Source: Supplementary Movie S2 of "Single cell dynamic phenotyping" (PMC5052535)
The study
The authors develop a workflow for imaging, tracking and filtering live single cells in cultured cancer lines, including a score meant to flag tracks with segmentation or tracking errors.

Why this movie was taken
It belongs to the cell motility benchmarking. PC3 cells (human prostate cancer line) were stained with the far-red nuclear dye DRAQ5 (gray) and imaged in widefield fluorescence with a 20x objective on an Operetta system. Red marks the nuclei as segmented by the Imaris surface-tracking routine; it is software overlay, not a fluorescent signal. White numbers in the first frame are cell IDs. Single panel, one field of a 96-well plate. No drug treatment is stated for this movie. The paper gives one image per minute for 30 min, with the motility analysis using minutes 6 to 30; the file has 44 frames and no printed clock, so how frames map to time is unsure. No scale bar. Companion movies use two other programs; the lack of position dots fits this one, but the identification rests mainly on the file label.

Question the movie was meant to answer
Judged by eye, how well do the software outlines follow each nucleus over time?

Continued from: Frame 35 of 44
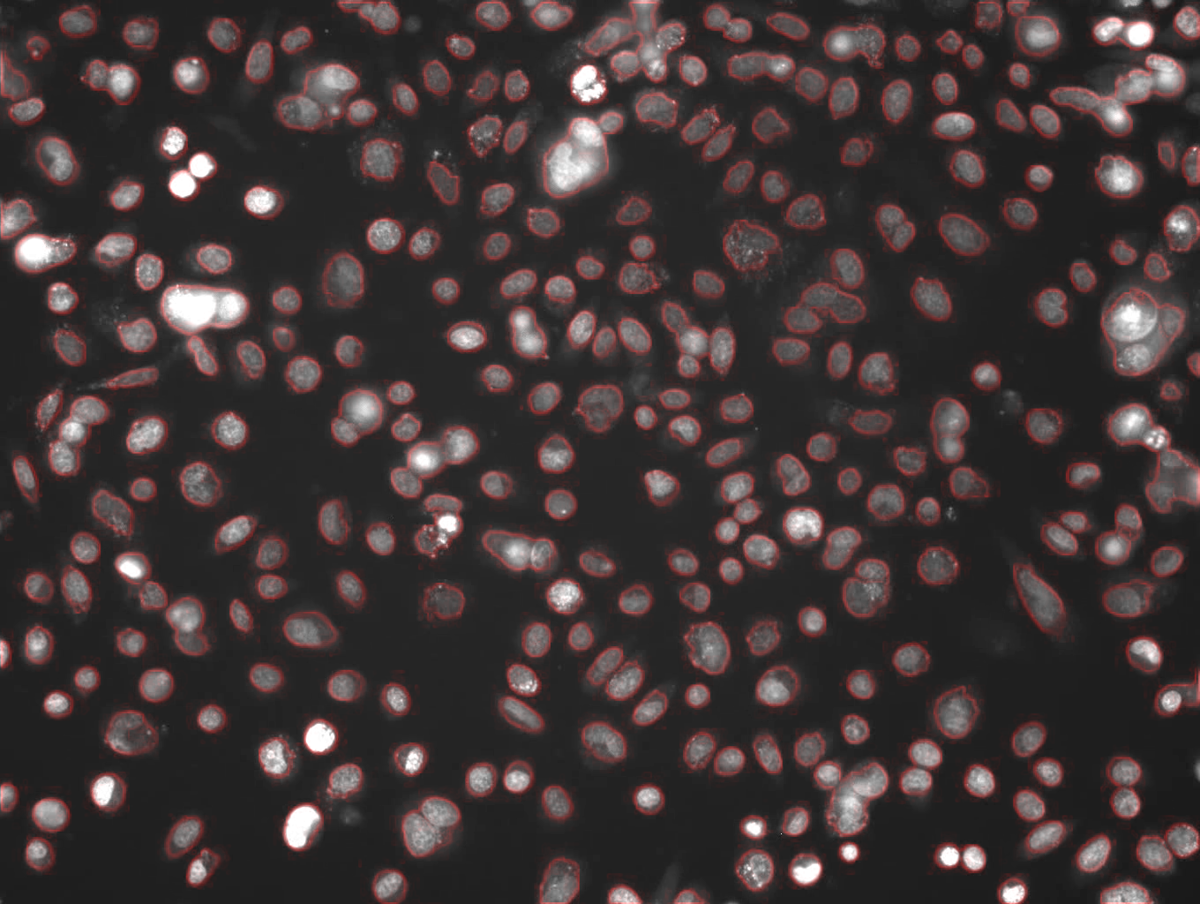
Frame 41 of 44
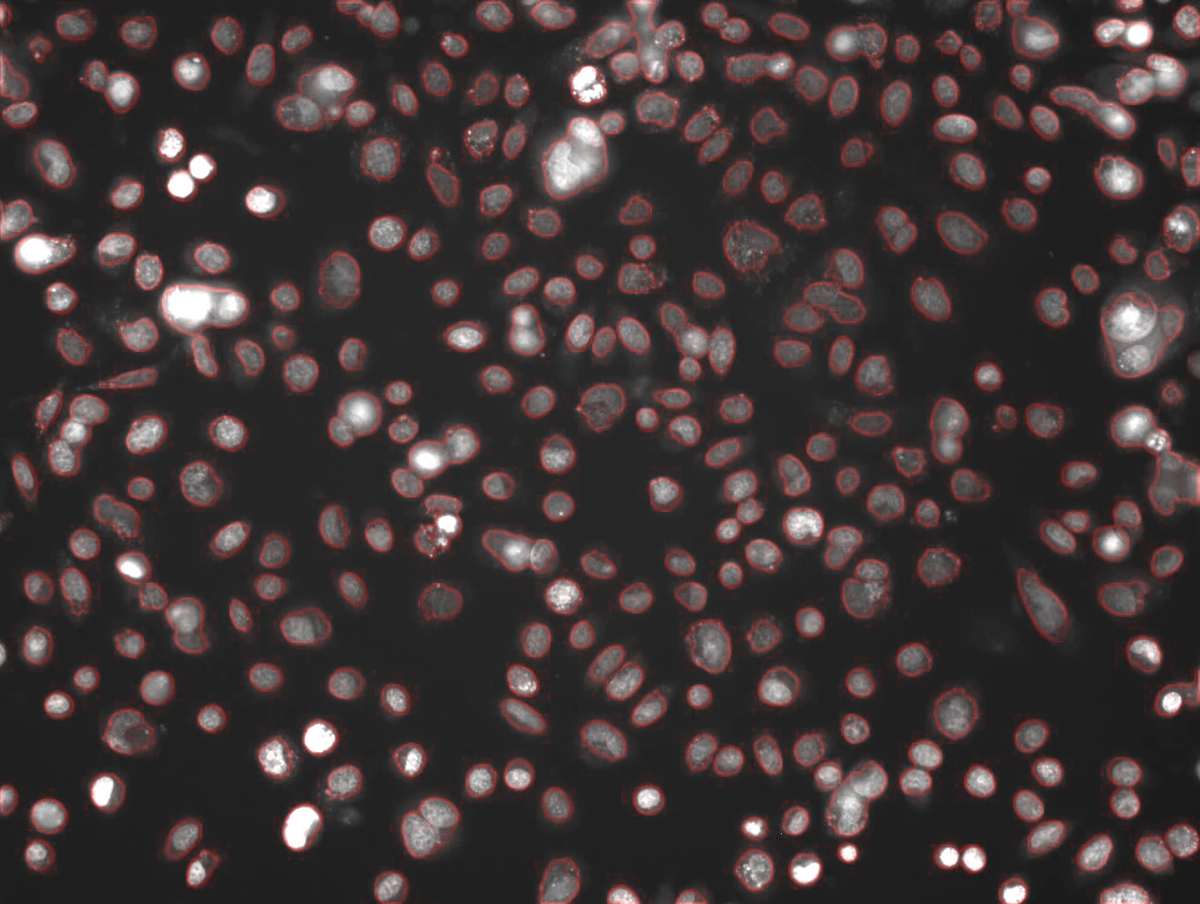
The PC3 cells continue slow, independent crawling without any visible division. The long nucleus on the lower right slides a little farther along its axis, toward its lower end. This suggests persistent migration, probably by a polarised cell that protrudes ahead and retracts behind, although its leading edge cannot be seen.

Some nuclei deform more than they travel. On the left, below the narrow cell, an elongated nucleus becomes more bent and lobed, while a large oval farther down loses its pointed end. Shifting cytoskeletal forces or rotation could explain both; an overlapping second nucleus could also explain the lobes.

The small body right of centre tightens from haze into a compact, granular object and regains its contour by frame 38, while its neighbours stay similarly sharp. Its repeated blurring and return fits a loosely attached cell or fragment bobbing through focus better than one leaving the layer.

The bright triplet shows no chromosome separation. Its third member gains only a little more signal, approaching the display limit, and the later-brightening nucleus of the pair at the lower edge overtakes its partner. Most contours follow these small displacements well, with faint or overlapping nuclei remaining the weak points.

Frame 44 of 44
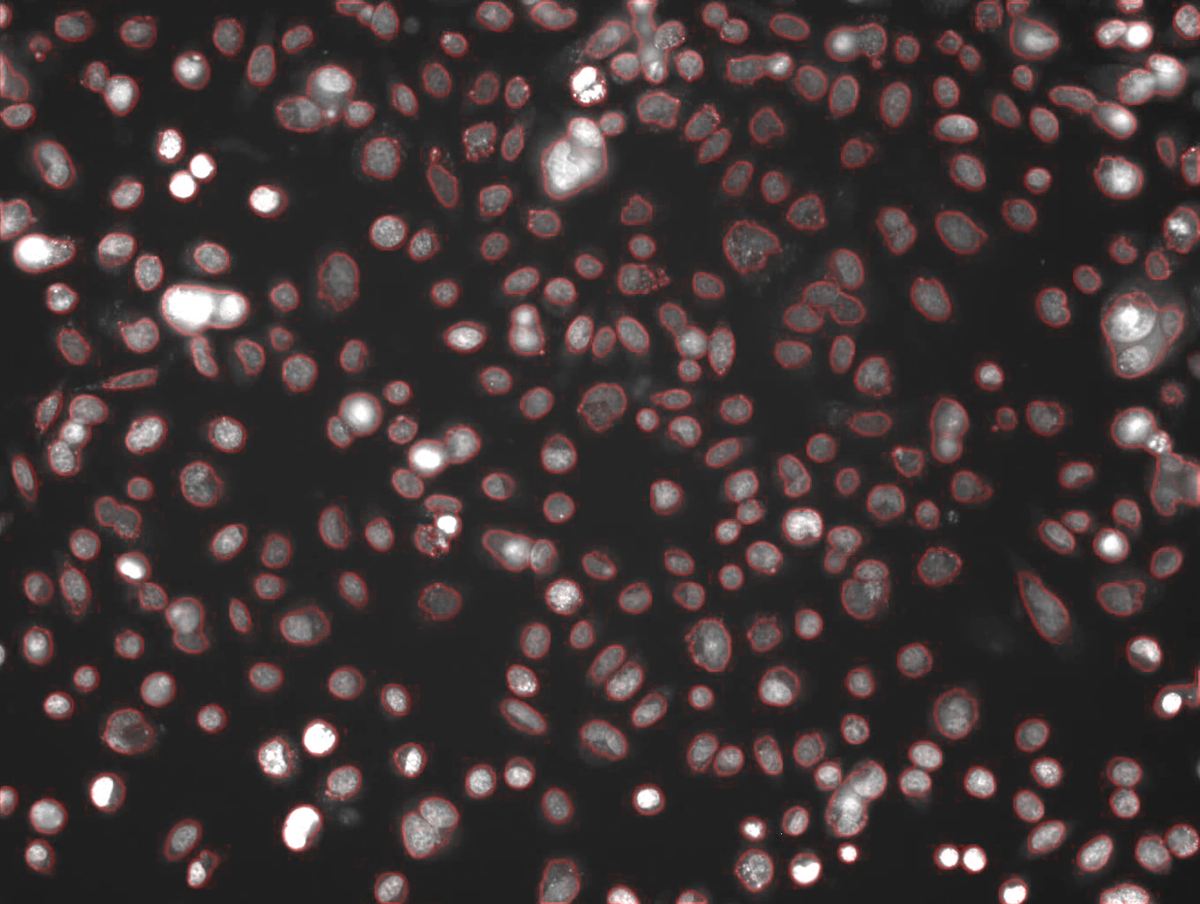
The PC3 cells end the movie creeping by only small fractions of a nuclear width, a median of about 0.04 over these last two minutes. The bright triplet and the compact pair at the lower edge keep their spacing, so neither shows progress through anaphase, although the later-brightening member of the pair still gains DRAQ5 signal. This fits condensed, dying cells, but slow or arrested mitosis remains possible.

On the left, the elongated nucleus below the narrow cell draws in at the waist until it looks like two joined lobes. Its chromatin stays pale and uncondensed, so this is not a division; the nucleus is probably being bent or constricted, or two overlapping nuclei are sliding apart.

Toward the upper right, an elongated nucleus and its brighter neighbour still share one contour, but the neck between them narrows, probably because their contact loosens slightly. The large pale nucleus right of the brightest cluster gains a ragged lower contour while its body stays put, so weak DRAQ5 signal at its margin is probably being included.

Over the movie, the contours follow most isolated oval nuclei well, but falter where nuclei overlap, blur or have granules around them. Without IDs in these later frames, good outlines cannot prove that each cell's identity was kept.

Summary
PC3 cells crawl by pushing out actin protrusions, gripping the substrate and contracting, and they carry the DRAQ5-stained nucleus along. From frame 6 each picture is shown twice, so the file holds 24 different pictures; at the paper's one per minute it spans about 23 minutes. The second showing carries the next picture's outlines.

The whole field drifted by about 0.4 of a nuclear width, mostly early. Beyond that, cells moved slowly and independently: a median of about half a width from frame 2 to 44, with about one in six moving more than a full width. Movement slowed, from about 0.10 width in the first three minutes to 0.06 in later three-minute spans, and fewer nuclei were strongly elongated (72 of 291 tracked at frame 2, 38 at frame 44).

Contacts opened and closed without visible division. One small, probably loosely attached cell rolled round a neighbour (frames 10–14), left focus, and was sharp again at frame 22. A scattered minority of nuclei brightened strongly, each at its own time.

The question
The movie answers this partly. Isolated, in-focus oval nuclei are outlined well throughout, and their contours follow both movement and shape change. Outlines that seem to run ahead in odd-numbered frames reflect the repeated pictures, so even-numbered frames are the fair test after frame 6. Touching or piled-up nuclei are less reliable: the brightest cluster stays inside one shared perimeter, while other groups are split or joined differently over time. Faint nuclei gain or lose outlines (frames 7–17), and the rolling cell goes without one for several minutes. Granules and weak cytoplasmic signal, expected because DRAQ5 also glows faintly outside the nucleus (PMC6339324), distort some edges. IDs appear only in frame 1, so outline quality can be judged, but identity through contacts and dropouts cannot.

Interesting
1. About one tracked nucleus in eight gains 50% or more in DRAQ5 signal, while the median gain is only about a tenth to a fifth. The partner of nucleus 175 rises from the start, a kidney-shaped nucleus mainly around frames 14–28, the triplet's third member mainly over frames 17–35, and one of the pair at the lower edge only after frame 23. Most of these do not shrink, so this could be chromatin condensation, early death or a sudden rise in dye entry; widening display saturation hides the final level. The selective, staggered brightening is clear; its cause is not. Annexin V, a caspase reporter, a dye-exclusion stain and phospho-histone H3 would separate these.

2. Cells slow down and nuclei round during the movie. They may be retracting, recovering from being moved, or reacting to DRAQ5 or light; strong blue light slows PC3 cells (PMC8718804), but far-red imaging was not tested there. Confidence in the slowing is good, in the cause low. Membrane and actin labels, with and without dye and at different light doses, would test this.

3. The ringed cell at the right edge contains a round body beside a curved nucleus from frame 5 to 44. It could be a cell inside another cell, or a multinucleated or overlapping group. Confidence is low. Confocal stacks with membrane and lysosome markers would decide.

